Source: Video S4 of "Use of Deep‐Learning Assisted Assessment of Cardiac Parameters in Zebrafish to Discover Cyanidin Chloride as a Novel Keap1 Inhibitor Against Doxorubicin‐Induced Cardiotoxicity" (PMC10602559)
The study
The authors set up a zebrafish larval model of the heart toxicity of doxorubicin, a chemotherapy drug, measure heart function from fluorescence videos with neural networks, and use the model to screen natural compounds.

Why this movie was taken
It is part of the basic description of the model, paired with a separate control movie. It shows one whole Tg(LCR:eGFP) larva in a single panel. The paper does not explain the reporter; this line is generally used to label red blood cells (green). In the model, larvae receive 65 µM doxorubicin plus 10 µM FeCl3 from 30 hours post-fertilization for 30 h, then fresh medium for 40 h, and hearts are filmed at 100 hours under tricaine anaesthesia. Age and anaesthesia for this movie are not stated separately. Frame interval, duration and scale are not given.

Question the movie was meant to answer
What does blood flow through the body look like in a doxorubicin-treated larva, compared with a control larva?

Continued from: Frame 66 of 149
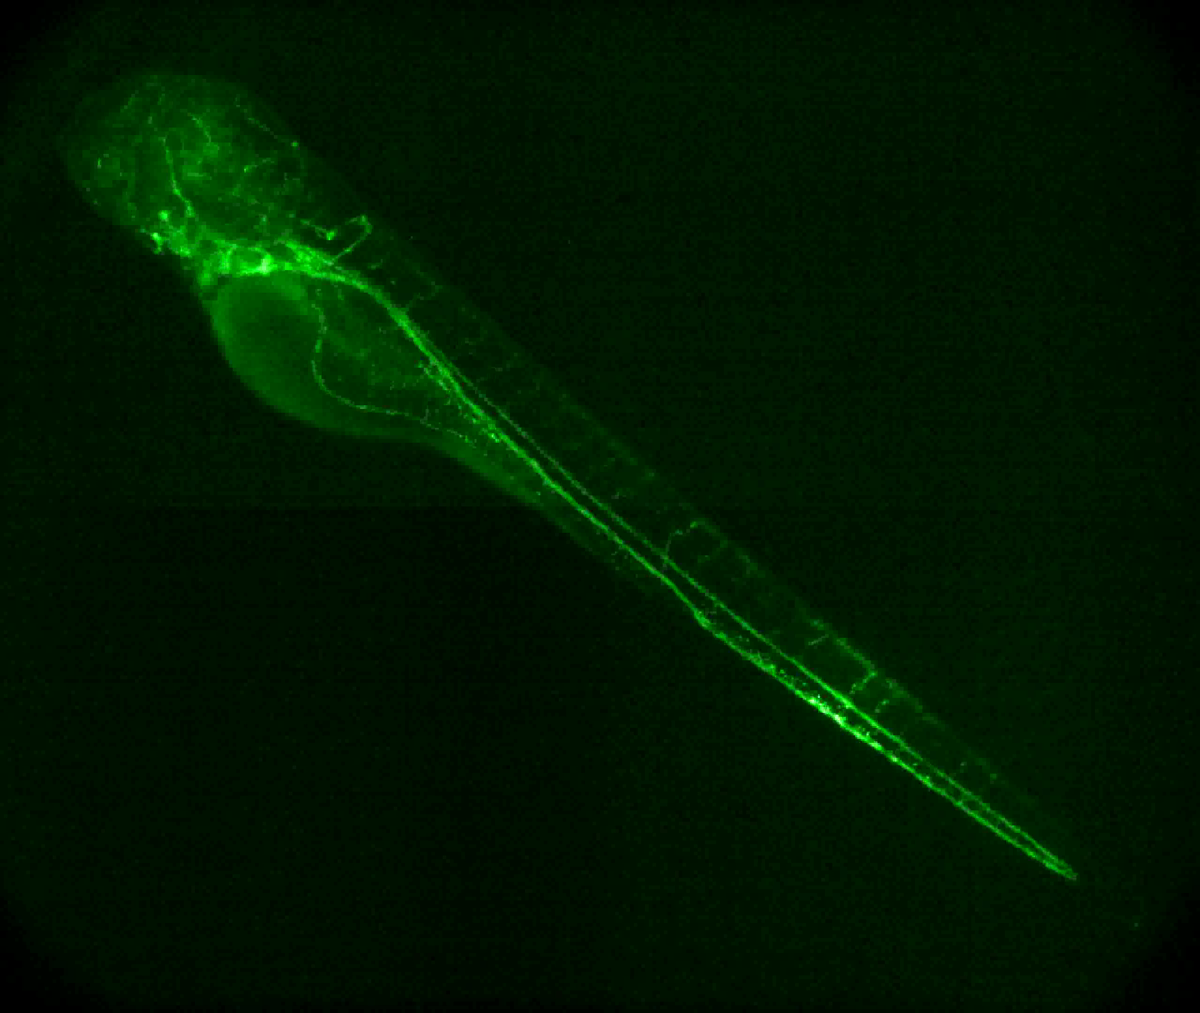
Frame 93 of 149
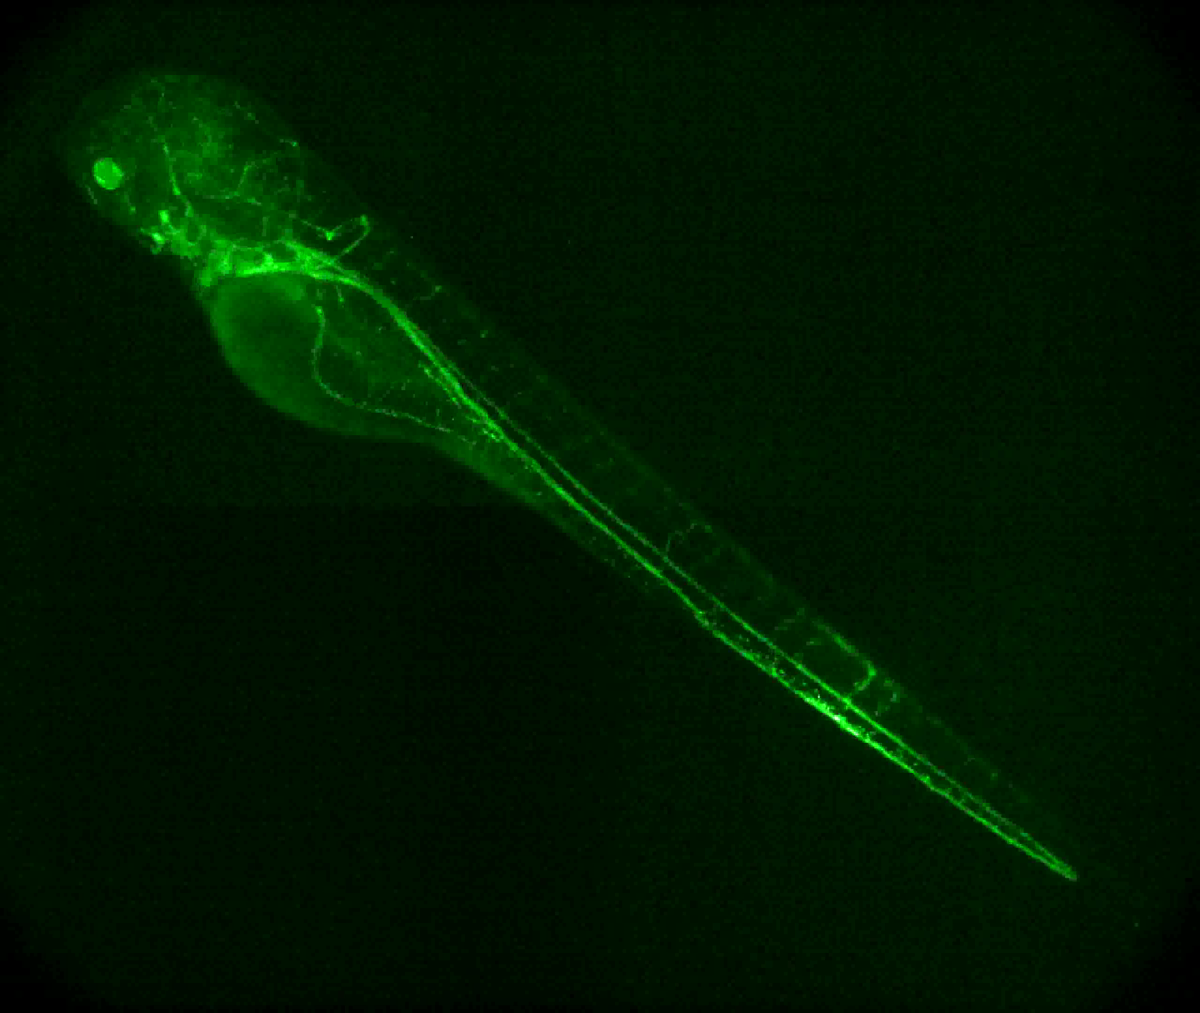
The heart still delivers ordered beats with no visible fatigue. The ventricle fills sharply as the atrium empties, stays full for a few frames, then ejects while venous blood closes the gap behind it. Similar emptied states at frames 66, 80 and 93 keep the spacing near 13 frames, so the rhythm remains steady.

Small vessels continue to trade red cells. The probable fin loop is more continuous again, a vessel across the hindbrain region stands out, and the mid-trunk intersegmental loop is fainter. Tail intersegmental vessels and a short dorsal link between them carry bright cells. These shifts in both directions fit intermittent capillary traffic better than spreading stasis. The ventral-tail clusters persist.

The lens glow returns as a sharp disc in its old place within about six frames, just after a streak appears on the lens edge. It outlasts a whole beat, then loses about a third of its brightness at the last ejection. GFP turnover or bleaching would not readily explain loss and return, and the unmoved lens makes eye rotation less likely. Red cells lingering behind the lens could light it, but this is a guess.

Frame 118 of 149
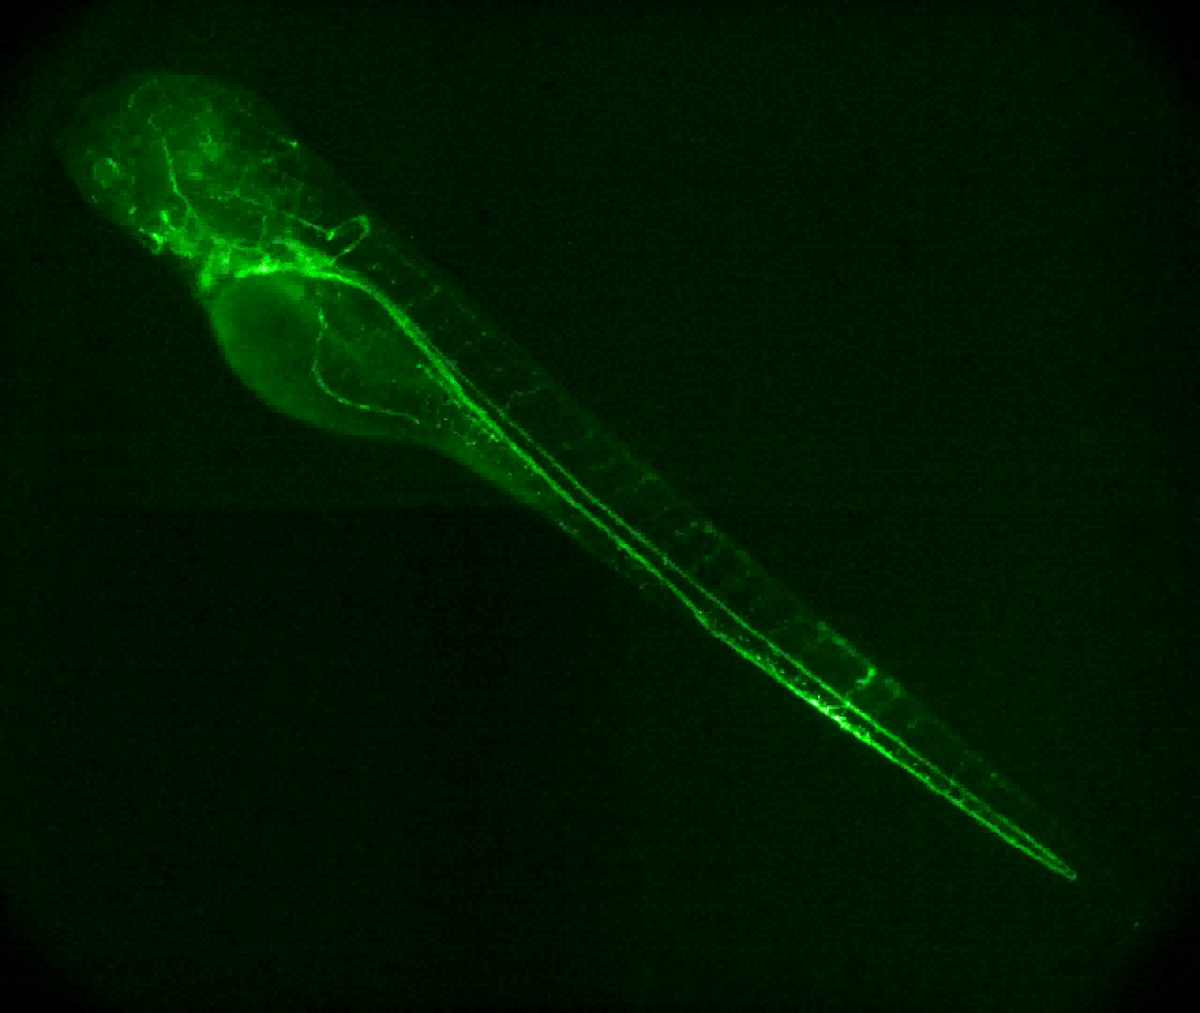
The heart still drives the same ordered beat. Blood collects in the atrium, the ventricle fills within about two frames, stays bright briefly, then ejects. At frames 105 and 118 the ventricle is similarly part-emptied, so the spacing remains near 13 frames.

Capillary traffic keeps shifting without net loss. Red cells draw a long line through the head toward the fin base and fill the probable fin loop more completely, while the crossing hindbrain vessel and mid-trunk intersegmental loop fade and the tail's dorsal link breaks up. The trunk vessels stay filled and the ventral-tail clusters persist, again without visible congestion.

The lens first brightens again while an intense spot travels along its edge, peaking as the ventricle is full in the first of the two beats. It then dims steadily through the next filling and ejection, leaving a faint outline with a small spot at its edge. Because the disc stays put and other tissue stays sharp, eye rotation or focus is an unlikely cause. The lens may relay light from red cells moving through vessels behind it, though this is a guess.

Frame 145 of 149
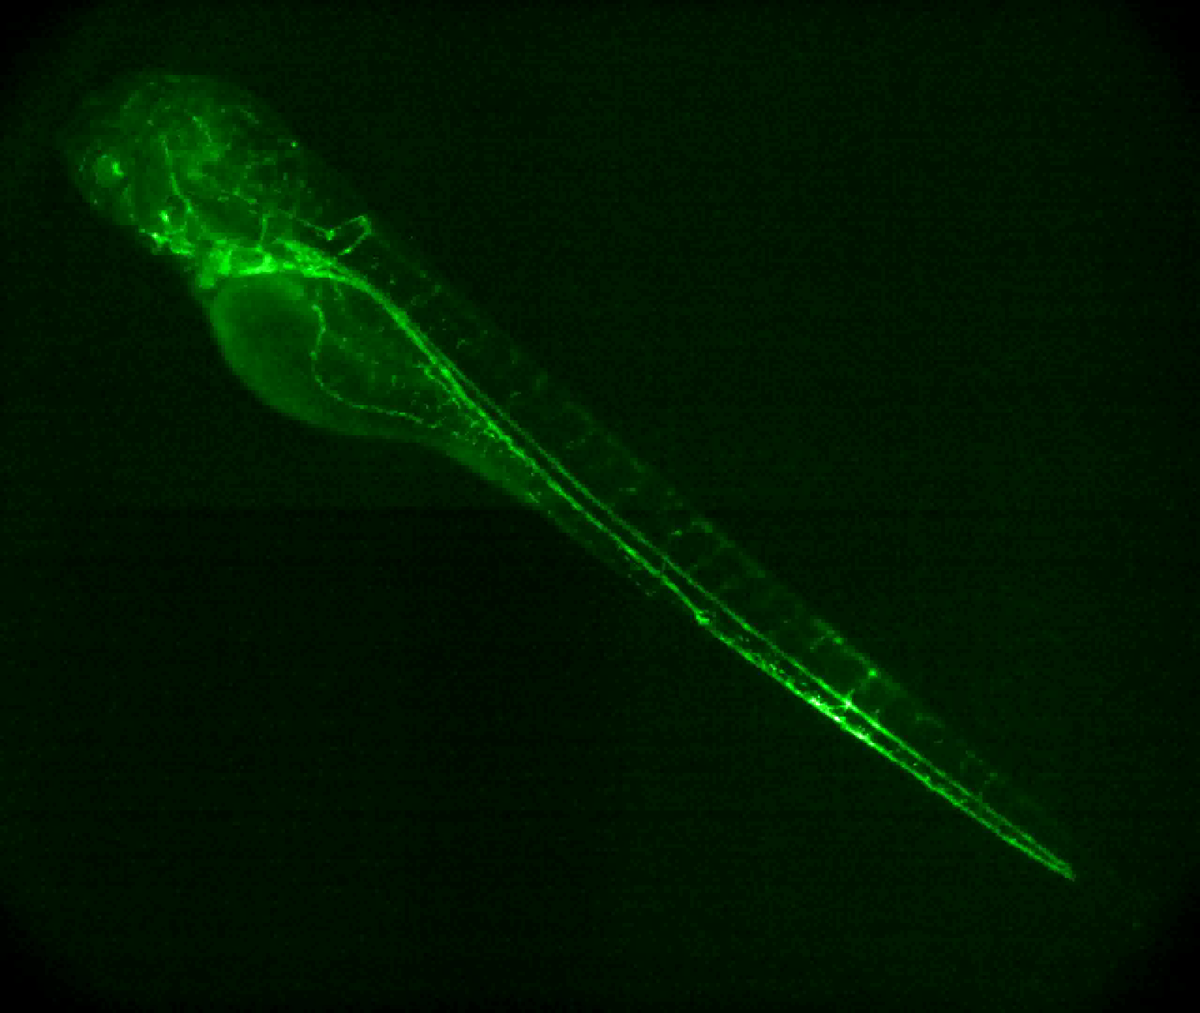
The heart keeps the same ordered beat. Atrial blood builds up while the ventricle is nearly empty, then fills it as a bright pool within two frames and leaves the usual gap. The pool dims over the next six frames as venous blood closes the gap. Frames 118, 132 and 145 show similar part-emptied ventricles, so the spacing stays near 13 frames.

Capillary traffic still shifts without net loss. The line toward the fin base and the tail's dorsal link break up, while a short branch above the heart fills. Head vessels look richer, though a compression refresh may exaggerate this. The trunk vessels and ventral-tail clusters persist.

The bright spot at the lens edge comes and goes, and is now a short curve. Hyaloid vessels embrace the larval lens as a basket by 5 days [PMC2169232], so red cells passing there are probably a source of this changing signal, strengthening the blood-dependent reading.

This larva, most likely the untreated control, shows no circulatory failure: cells in the tail aorta surge after each ejection while venous cells move steadily. Subtler weakness would need timed chamber measurements.

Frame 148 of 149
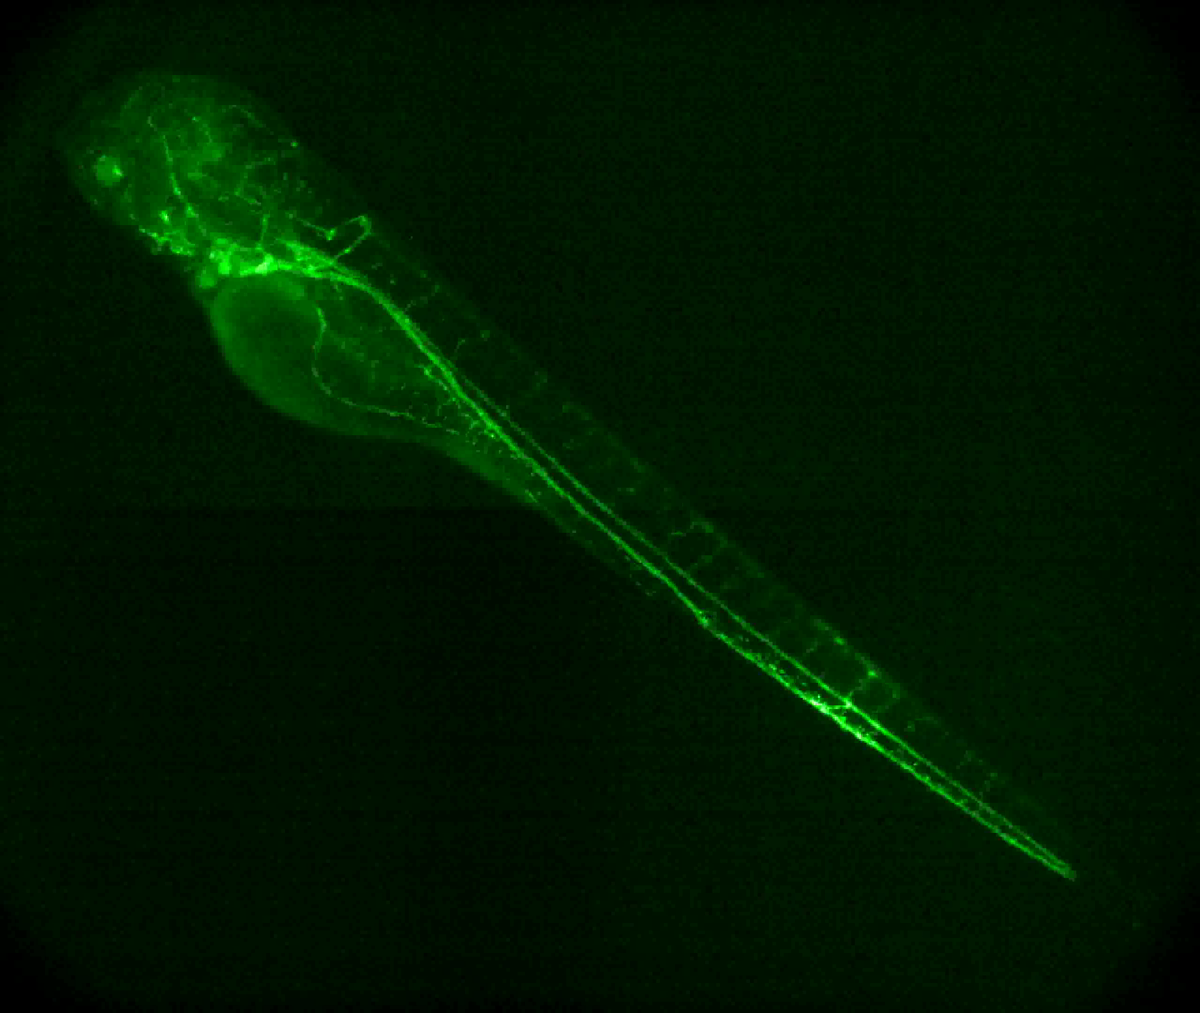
The ventricle is nearly empty while the atrium refills for the next beat. Most of the ejection is already over, and the ventral pool changes little, remaining a small, dim remnant. A darker gap separates the heart from the gill vessels, as expected once the outflow pulse has passed. Behind it, red cells concentrate at the venous inflow, which brightens over the yolk. This matches the late phase of earlier beats, so the rhythm shows no change as the movie closes.

Red cells fill the probable fin loop more completely, and a thin vessel over the hindbrain and the upper end of the long head vessel reappear. The ventral-tail clusters stay put.

The lens disc brightens again in place as the curve at its edge shrinks to a spot. Red cells moving from the edge to behind the lens could explain both, but the opposite changes leave the source unproven.

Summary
A zebrafish larva's atrium and ventricle drive blood through the gill arches to the head and aorta, and veins return it. Red cells carry the reporter, so signal marks blood rather than vessel walls. Throughout the movie, blood crowded the probable atrium, passed into a compact ventricular pool within about two frames, then left as the atrium refilled. Frames 5–14 show one filling and emptying, with gill-arch vessels brightening near frame 10. Eleven fillings, from about frame 6 to 139, give 13.3 frames per beat without visible drift. Every third frame repeats the one before, so a beat spans about nine distinct images.

Cells in the tail aorta ran toward the tail tip and took steps about twice as long just after ejection as during filling. Cells in the caudal vein and the subintestinal vessel returned forward at a steadier pace. Fin, head and intersegmental vessels gained and lost red cells, while bright ventral-tail clusters stayed in place. The lens glowed until about frame 24, darkened, glowed again from about 67, dipped near 93, rebounded near 100–105, faded by about 116 and partly recovered at the end. Real times are unavailable because the frame interval is unknown.

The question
This larva is most likely the untreated control, despite the file order. It has no visible pericardial swelling, an ordered beat, a pulsing aorta and perfused small vessels. The paper's other blood-flow movie looks like the treated animal: a swollen heart sac, a tail aorta without visible cells, and ventral-tail cells that do not advance, although its heart still beats about every 12–13 frames. One of the paper's two heartbeat movies shows the same swelling. Together they suggest that doxorubicin leaves the heart beating but greatly reduces the blood it moves.

The assignment rests on appearance, because the files carry no labels. Only one larva is seen per condition. Absolute heart rate and flow speed need the frame interval and scale, and chamber walls are unlabelled, so ejection fraction cannot be measured.

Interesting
1. *Blinking lens.* The glow persists across several beats, disappears and returns in the same place. Brief bright spots travel along the lens edge, even during dark periods, and the larva in the other movie shows similar spots. They are probably red cells in hyaloid vessels, which wrap the lens by 5 days [PMC2169232]; the glow may be light from a cell lingering behind the lens. Confidence: moderate for the spots, low for the glow. Fast confocal imaging with a vessel marker, plus temporary cardiac arrest, would test this.

2. *Retained ventral-tail clusters.* These could be erythroid cells maturing in hematopoietic tissue, or cells trapped beside the flowing vein. Confidence: high that they persist, moderate on hematopoiesis. Combining vessel and progenitor markers with photoconversion, in treated and control larvae, would separate these and reveal any drug effect on blood formation.

3. *Intermittent capillaries.* Small vessels lose and regain red cells while the trunk stays filled. In the zebrafish trunk, a red cell entering a fine vessel raises its resistance and makes another entry less likely for a moment, which evens out delivery [PMC5747476]. That feedback could contribute here; low red-cell number is another possibility. Confidence: moderate for intermittency, low on cause. Counting cell entries per vessel at a known frame rate, in treated and control larvae, would test this.

